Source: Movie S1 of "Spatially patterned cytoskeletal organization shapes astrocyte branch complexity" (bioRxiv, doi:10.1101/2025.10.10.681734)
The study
The authors purify astrocytes from the cortex of P5–P7 rat pups by immunopanning and grow them in serum-free medium, where they take on a branched shape. They survey microtubules, intermediate filaments and actin in these cells by immunostaining, live imaging and cryo-electron tomography.

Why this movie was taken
It is the example live recording for the analysis of microtubule orientation. The astrocytes were transfected with EB3-mNeonGreen (shown in cyan), a protein that labels the growing plus ends of microtubules, and imaged about four days later, at 13–14 days in culture. No drug treatment is described. Single panel, a single confocal plane on a spinning-disk microscope at 37 °C; one frame every 3 s for 3 min, played at 10 frames per second. Scale bar 20 µm. In the paper, movement away from the cell body (soma) is called anterograde and movement towards it retrograde.

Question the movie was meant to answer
How does the EB3 signal move over time in the astrocyte branches, and in which direction relative to the cell body?

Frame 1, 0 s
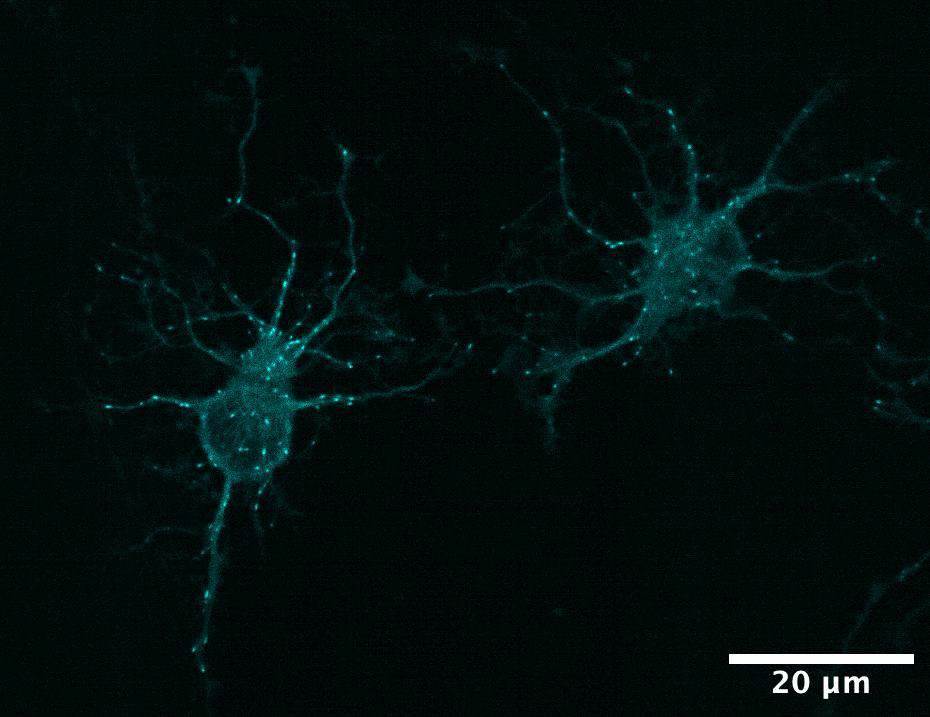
These two branched cortical astrocytes are building microtubules throughout their cytoplasm. Microtubules give the branches mechanical support and serve as tracks for motors, which read their polarity: in general, most kinesins walk toward plus ends and dynein toward minus ends. EB3 recognises the nucleotide state of freshly added tubulin, so EB3-mNeonGreen gathers as a short comet on a growing plus end and is lost when growth stops. Individual EB3 molecules exchange rapidly, so a moving comet reports tubulin addition rather than cargo transport. Its direction therefore reveals polarity: anterograde comets mark plus-end-out microtubules, retrograde ones plus-end-in. In other cells, axons are uniformly plus-end-out and mammalian dendrites mixed; the movie asks which pattern astrocyte branches follow.

At this moment, growing ends appear as bright puncta and short streaks in both somata, along primary branches, in thin side processes and close to several tips, so assembly is not confined to the cell body. Puncta crowd the pole of the left astrocyte where several branches converge, perhaps because many microtubules enter there or a nucleating site lies nearby. The dimmer fill is probably unbound and weakly lattice-bound EB3. Stable or shrinking microtubules are largely invisible, and one still frame cannot show direction.

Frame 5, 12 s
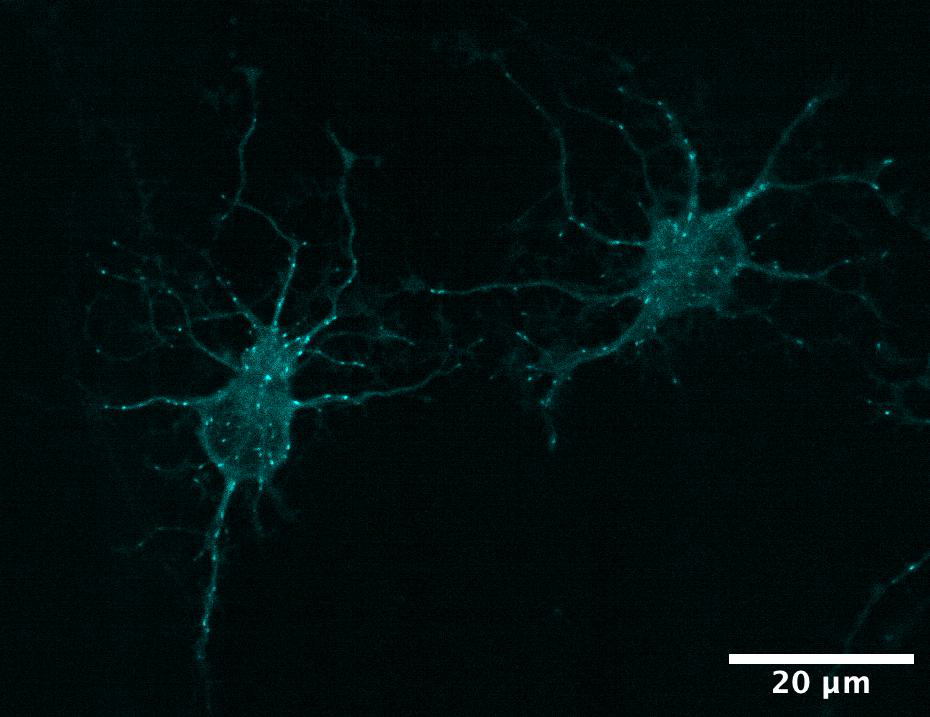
Microtubules are elongating inside established branches, and the plus ends that can be followed most clearly grow away from the soma. In the left astrocyte, one EB3 comet probably travels down the long lower process, covering roughly 3 µm in 12 s (about 0.25 µm/s), a typical polymerisation speed in other mammalian cells. Another leaves the widened end of an upper branch and enters a thin extension beyond it. Comets also advance to the end of a short side process and, in the right astrocyte, toward the tip of its lower branch. These microtubules are therefore plus-end-out, even in fine distal processes.

EB3 is lost from the tip of the long lower process, where growth has probably paused or switched to shrinkage, although an end could also have left the focal plane. The branches largely keep their shape, so this assembly mainly renews existing tracks. In crowded proximal branches, comets are too close to match safely across 3 s steps, so retrograde growth is not excluded.

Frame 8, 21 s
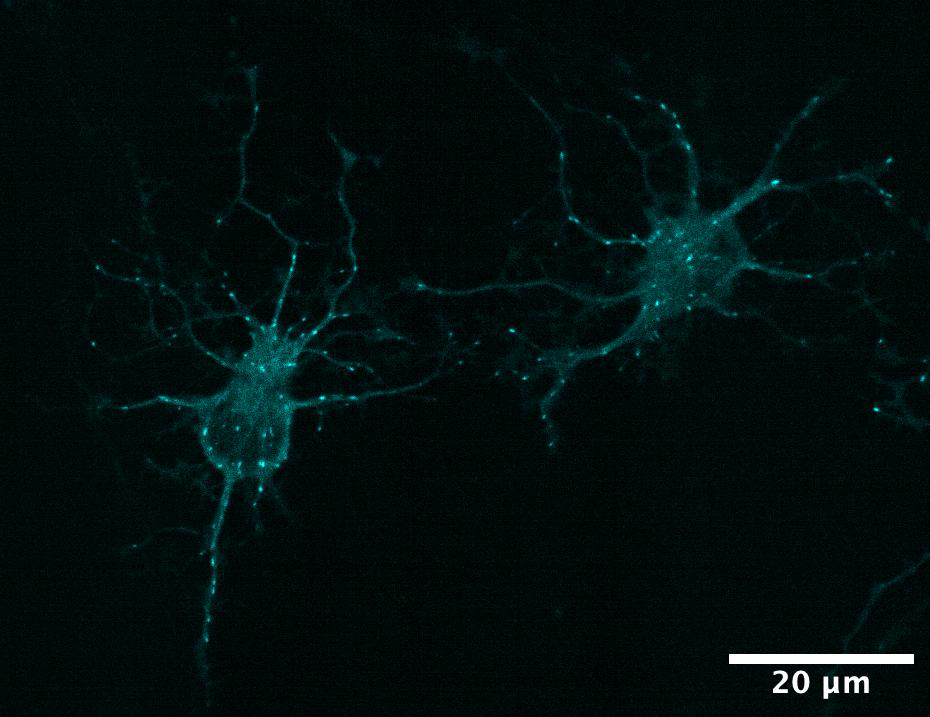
Assembly continues in both astrocytes, and the microtubule ends that can be followed again grow away from the soma, extending the plus-end-out pattern to more branches. In the right astrocyte, EB3 comets advance to the end of the long branch reaching toward its neighbour, along a fine process of the lower arbor, and up to the fork of a thick upper branch. The leading comet between 18 and 21 s in the long branch covers roughly 0.6–0.8 µm, consistent with the earlier speed estimate.

Several comets follow one another in the right cell's curved upper branch, so this branch probably contains several microtubules growing at once. In the left astrocyte, comets also appear in short processes below the soma, while bright ends gather at the nearby rim; some microtubules probably grow from the soma into these processes. Individual signals come and go while the branches hold their shape, as expected of dynamic instability. No retrograde comet can be followed convincingly, but crowded stretches still leave that open.

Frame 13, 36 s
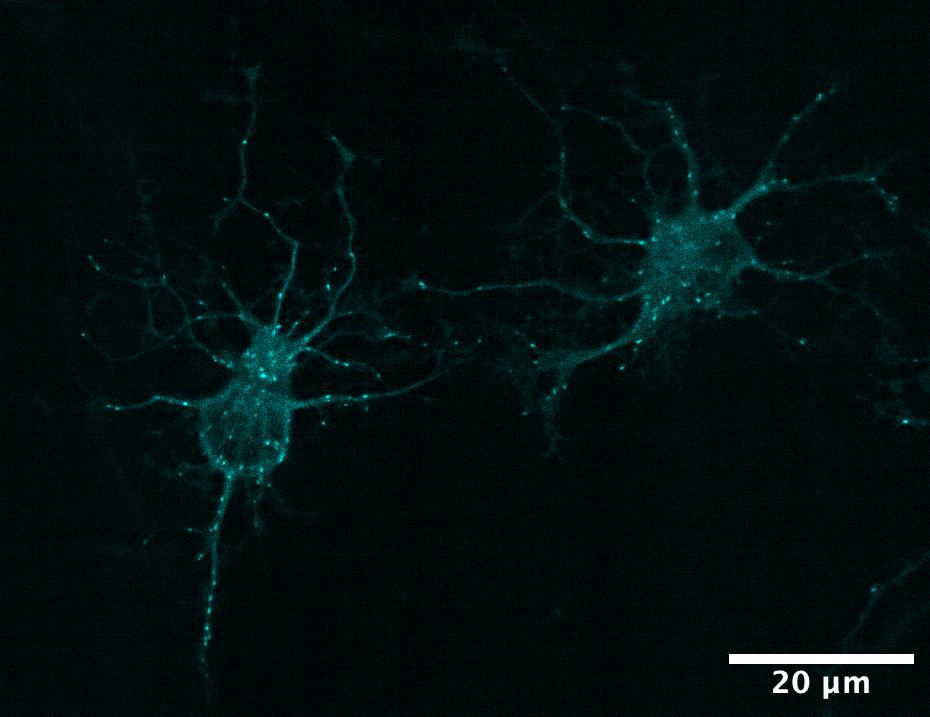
Most microtubules in the branches still grow outward, but the first ends growing toward the soma now appear, so these astrocytes also contain some plus-end-in microtubules. In the fine tail beyond the swelling of the left astrocyte's long lower process, a lone EB3 comet moves inward from 24 to 36 s, about 1.7 µm (0.15 µm/s). It is a retrograde run unless the tail belongs to another cell reaching in from below. In the right cell's lateral branch pointing away from its neighbour, another comet creeps about 1.2 µm back from the fork in 12 s (0.1 µm/s).

Successive ends also grow outward along the same tracks. In the right astrocyte's long branch, the first comet fades at the edge of the swollen end and another then advances to nearly the same place. In the left cell, growing ends refill the distal part of the long lower process, which had lost EB3 at its tip. In a thin upper branch of the right cell, one comet slows almost to a halt by 24–36 s while EB3 appears separately at the tip.

EB3 disappears from the tip of the right cell's lower branch while the branch stays in place. Growth there has probably paused or given way to shrinkage, leaving older, unlabelled microtubules and other filaments to hold the shape.

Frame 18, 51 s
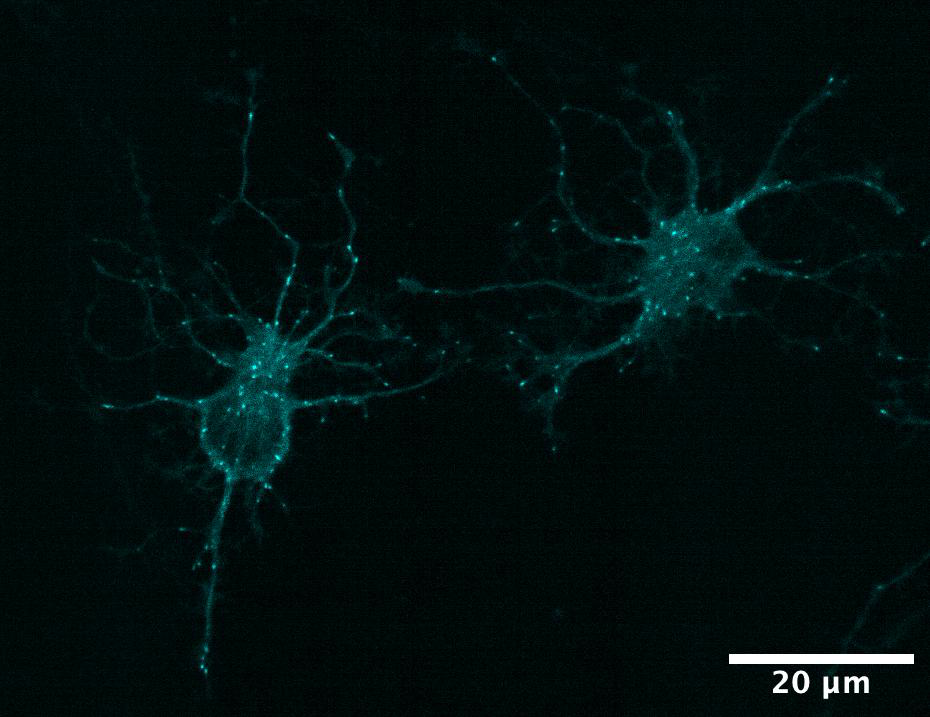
Microtubules grow right into a swollen branch end, while a few ends keep growing toward the soma. In the right astrocyte's long branch, an EB3 comet enters the swelling at about 36 s and crosses it by 51 s, covering roughly 2.5 µm (0.17 µm/s), as another end grows behind. The swelling is therefore open to growing microtubules.

In the left cell's lower tail, the inward comet continues to 42 s and reaches the swelling, about 2.4 µm in 18 s overall; the one in the right cell's lateral branch also continues until 42 s. In the right cell's upper outer branch, a comet probably moves inward about 1.6 µm from 36 to 42 s while others in the same branch advance to the tip. That branch therefore probably holds microtubules of both orientations, with outward growth more common.

In the left astrocyte's long lower process, comets spread along the distal half reach its end, leaving the stretch behind sparser. The right cell's curved upper branch changes similarly, so growing ends probably enter in uneven batches. EB3 returns by 45 s to the right cell's lower branch tip, through rescue of an existing microtubule or arrival of another. Comets now occupy short processes below the left soma, supporting entry from the nearby rim.

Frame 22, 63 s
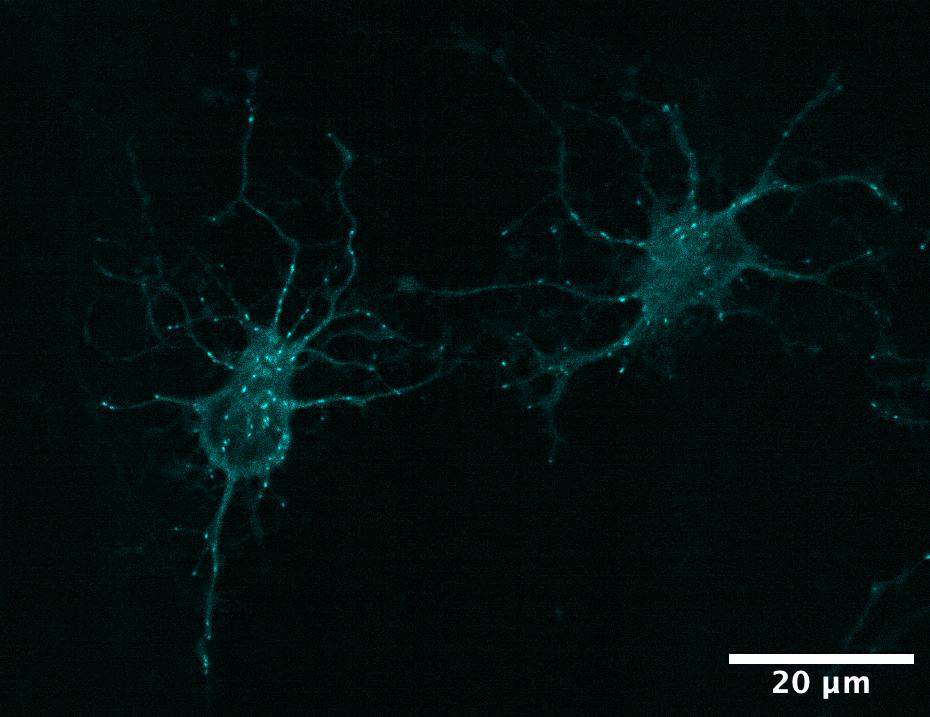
Outward microtubule growth continues in both astrocytes, and renewal in uneven batches becomes clearer. In the right cell's curved upper branch, the EB3 comets strung along its distal half at 51 s are nearly all gone by 63 s, while fresh ones occupy its base; one cohort has probably stopped growing as another enters. The upper outer branch also loses its bright tip comet, with another end growing behind.

In the left astrocyte, a comet in the curved upper branch grows about 0.9 µm outward from 57 to 63 s (0.15 µm/s), again plus-end-out. Another creeps beyond a thin side process toward a neighbouring lateral branch more slowly still. It may slow in the narrow process, and the apparent meeting could be simple overlap.

More growing ends appear within the left cell's lower soma by 60–63 s, although a focal shift could contribute. No further retrograde run can be followed securely here, with crowded branch bases still unresolved.

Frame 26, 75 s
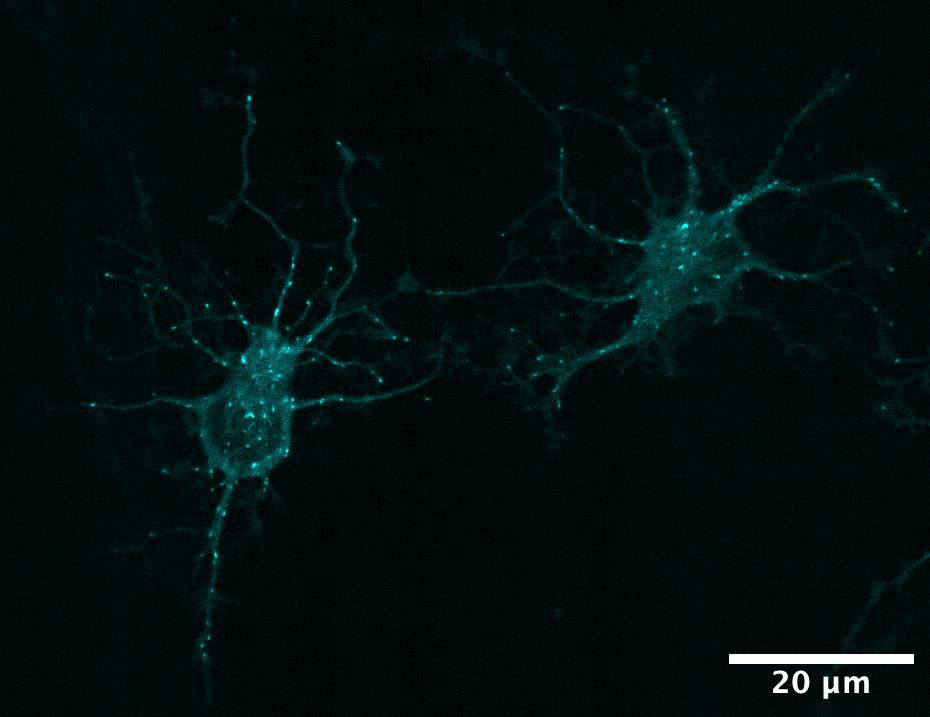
Microtubules in neighbouring branches keep growing outward but at clearly different rates, so elongation is controlled locally rather than by one cell-wide pace. In the left astrocyte, an EB3 comet in an upper lateral branch grows about 2.8 µm in 12 s (0.24 µm/s). In a longer upper branch and the lateral branch below, comets advance at only about half that rate. Less free tubulin, different end-binding proteins or resistance near the tip could slow them; this movie cannot distinguish these causes.

In the right astrocyte's long branch, two comets advance in file toward the swollen end. The leader moves about 1.2 µm from 66 to 75 s (0.13 µm/s), dimming at 75 s without reaching the swelling. In the left cell, a plus end passes through a swollen upper branch tip at 69 s and grows into the thin extension beyond it. Swollen ends are therefore entered repeatedly.

Fresh ends appear near the base of the left cell's long lower process while several remain near its tip, so batches overlap. Growing ends also become more numerous over the centre of the left lower soma, possibly through focus. No retrograde run can be followed securely here.

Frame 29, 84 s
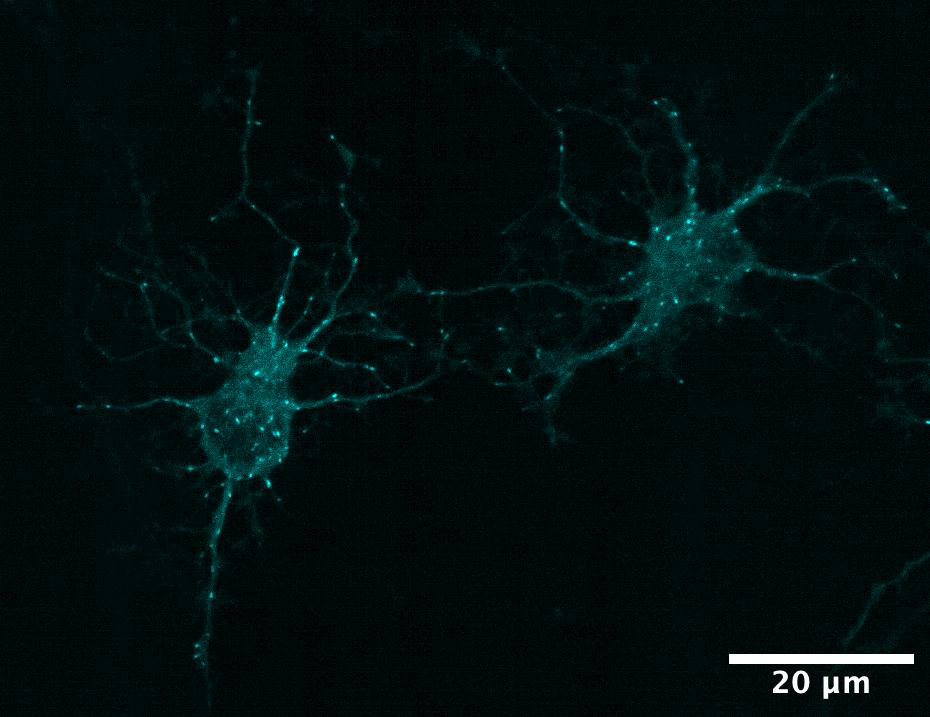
Plus ends in the right cell's long branch grow up to the swollen end one behind another. The leading EB3 comet advances about 1.1 µm between 75 and 84 s and reaches the base of the swelling by 81 s, while a follower lies roughly 2 µm behind. Its dimming at 75 s was therefore not the end of its run.

In the left astrocyte, a comet in an upper branch grows about 1.5 µm toward the bend in 9 s, its steps shortening a little as it arrives, so curvature or crowding may be slowing it. A neighbouring branch carries one about 2 µm outward in the same time. The end in the leftmost process and one near the base of the long lateral process also move outward, more slowly at roughly 0.15 µm/s.

In the thin extension beyond the left cell's swollen upper tip, EB3 continues outward. It fades at the tip of the longest upper branch, whereas growing ends stay clustered near the tip of the long lower process. No retrograde run can be followed securely.

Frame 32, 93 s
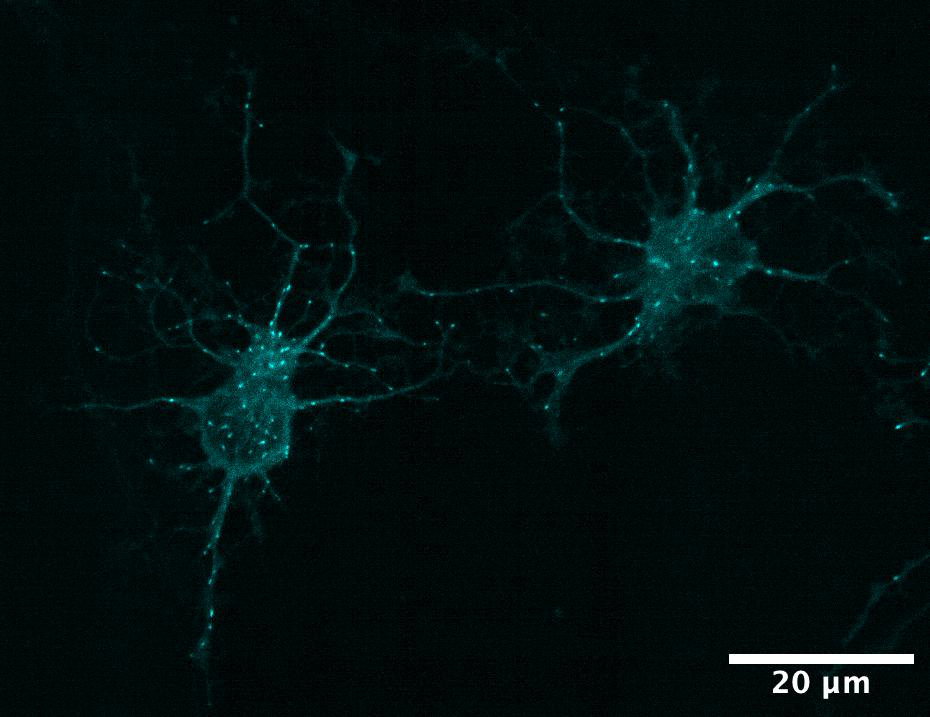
A growing microtubule rounds the left cell's bend and enters the thin link beyond it, so the link is plus-end-out at its near end. The EB3 comet that reached the bend at 84 s stands just inside the link by 90 s and edges farther along by 93 s; the bend did not stop it. A second punctum farther along the link holds position, so polarity there remains open.

Elsewhere ends keep starting and stopping independently. In the left astrocyte, a comet near the end of an upper lateral process advances in every frame, about 1.3 µm in 9 s (0.15 µm/s). In the neighbouring lateral branch, the tip signal barely moves, so growth there has probably paused or become very slow. The right cell's long curved upper branch carries two comets outward in file at roughly 0.1 and 0.2 µm/s.

In the left cell's long lower process, the tip cluster is lost by 87 s and comets refill the distal half by 93 s. In the right cell's long branch, EB3 enters the swelling by 90 s and dims by 93 s. More growing ends crowd the left soma's upper pole, perhaps the next supply for its branches. No retrograde run is convincing.

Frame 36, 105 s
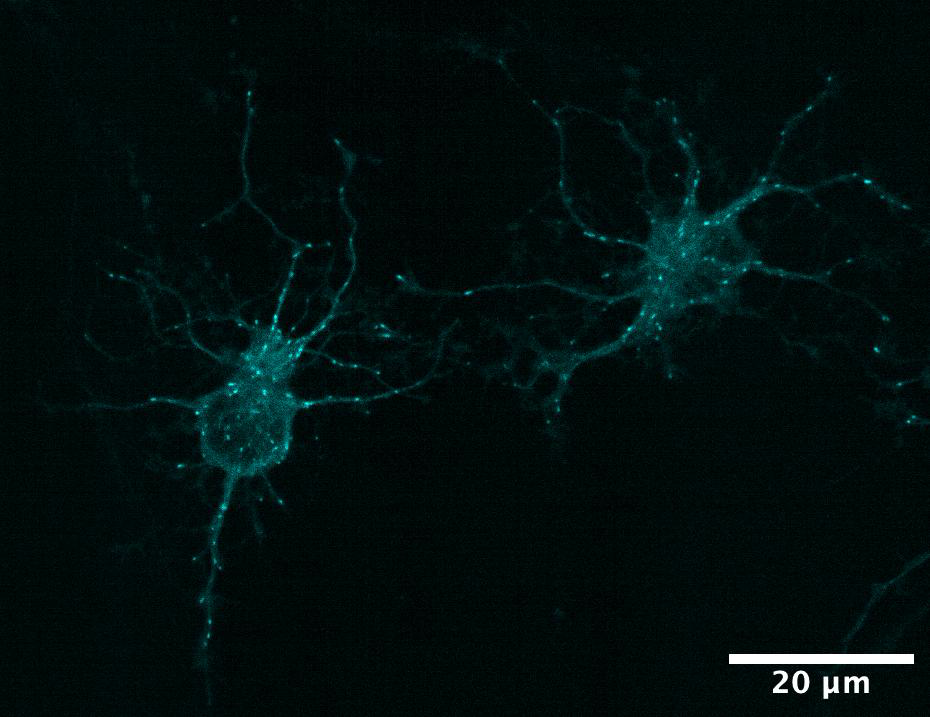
Microtubule ends again grow into swollen branch ends, so such entry is recurrent. In the right astrocyte's long branch, the EB3 comet that reached the swelling earlier is well inside it by 99 s and advances about another 1.2 µm by 105 s, with a follower behind. EB3 also marks the extension beyond a swollen left upper branch tip by 102–105 s, as it did earlier in the movie.

The left cell's leftmost process carries a comet about 2 µm outward in 12 s (0.17 µm/s). In a side spur of its lower process, EB3 creeps tipward at roughly 0.1 µm/s, whereas tip signals in the lateral branches barely move. At the bend, the end that entered the thin link edges farther along it at about 0.1 µm/s or less. The right cell's curved upper branch refills distally, another uneven batch.

Growing ends thin out across the left lower soma but appear at its rim and in a cluster above it, perhaps around the nucleus, though focal drift could cause this. No retrograde run can be followed securely.

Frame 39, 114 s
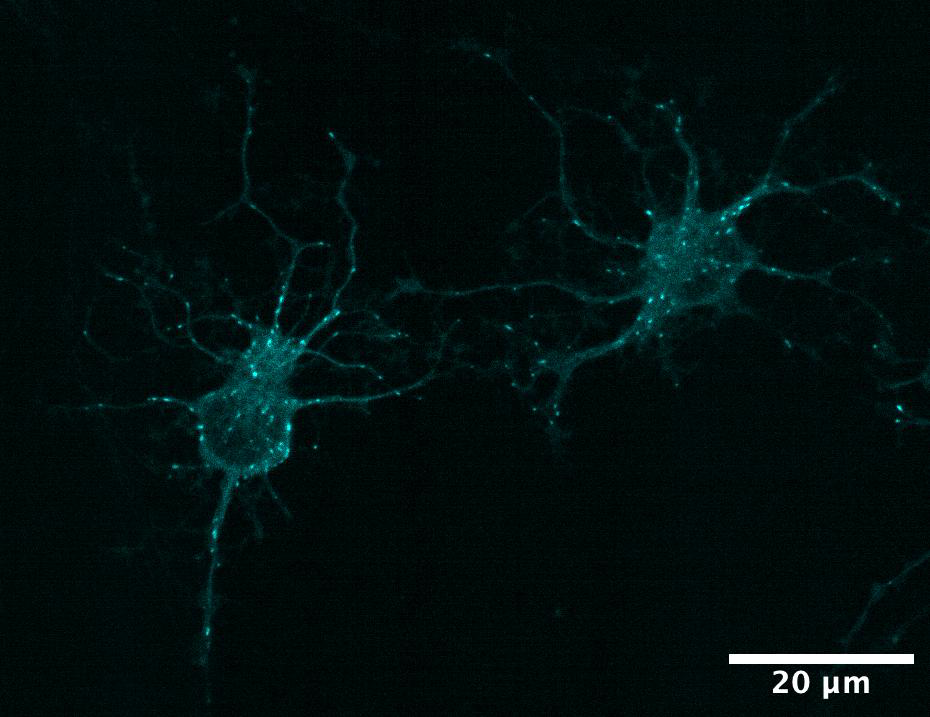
Two plus ends pass each other in opposite directions in one fine process, so microtubules of both orientations share it. In the left cell's leftmost process, one EB3 comet keeps growing outward while another, first seen nearer the tip at 105 s, moves about 1 µm toward the soma by 114 s (0.12 µm/s). The outward comet stays in view on both sides of the crossing, which makes a tracking mix-up unlikely.

Most other ends grow outward. A comet near the end of the right cell's longest thin upper branch advances in each frame, about 1.6 µm in 9 s (0.18 µm/s). Beyond the swollen tip of a left upper branch, a comet advances about 1 µm and then slows. In the left cell's lower process, a bright comet near the soma grows about 1 µm (0.1 µm/s). In the thin link beyond the bend, an end that entered earlier runs on outward, fastest from 111 to 114 s, which settles plus-end-out polarity along its near half.

In the right cell's long branch, the comet leaves the far side of the swelling at 108 s and is lost by 111 s; its upper outer tip loses EB3 by 114 s. These tips keep their shape. Growing ends return along the left soma's rim, while its centre stays sparse.

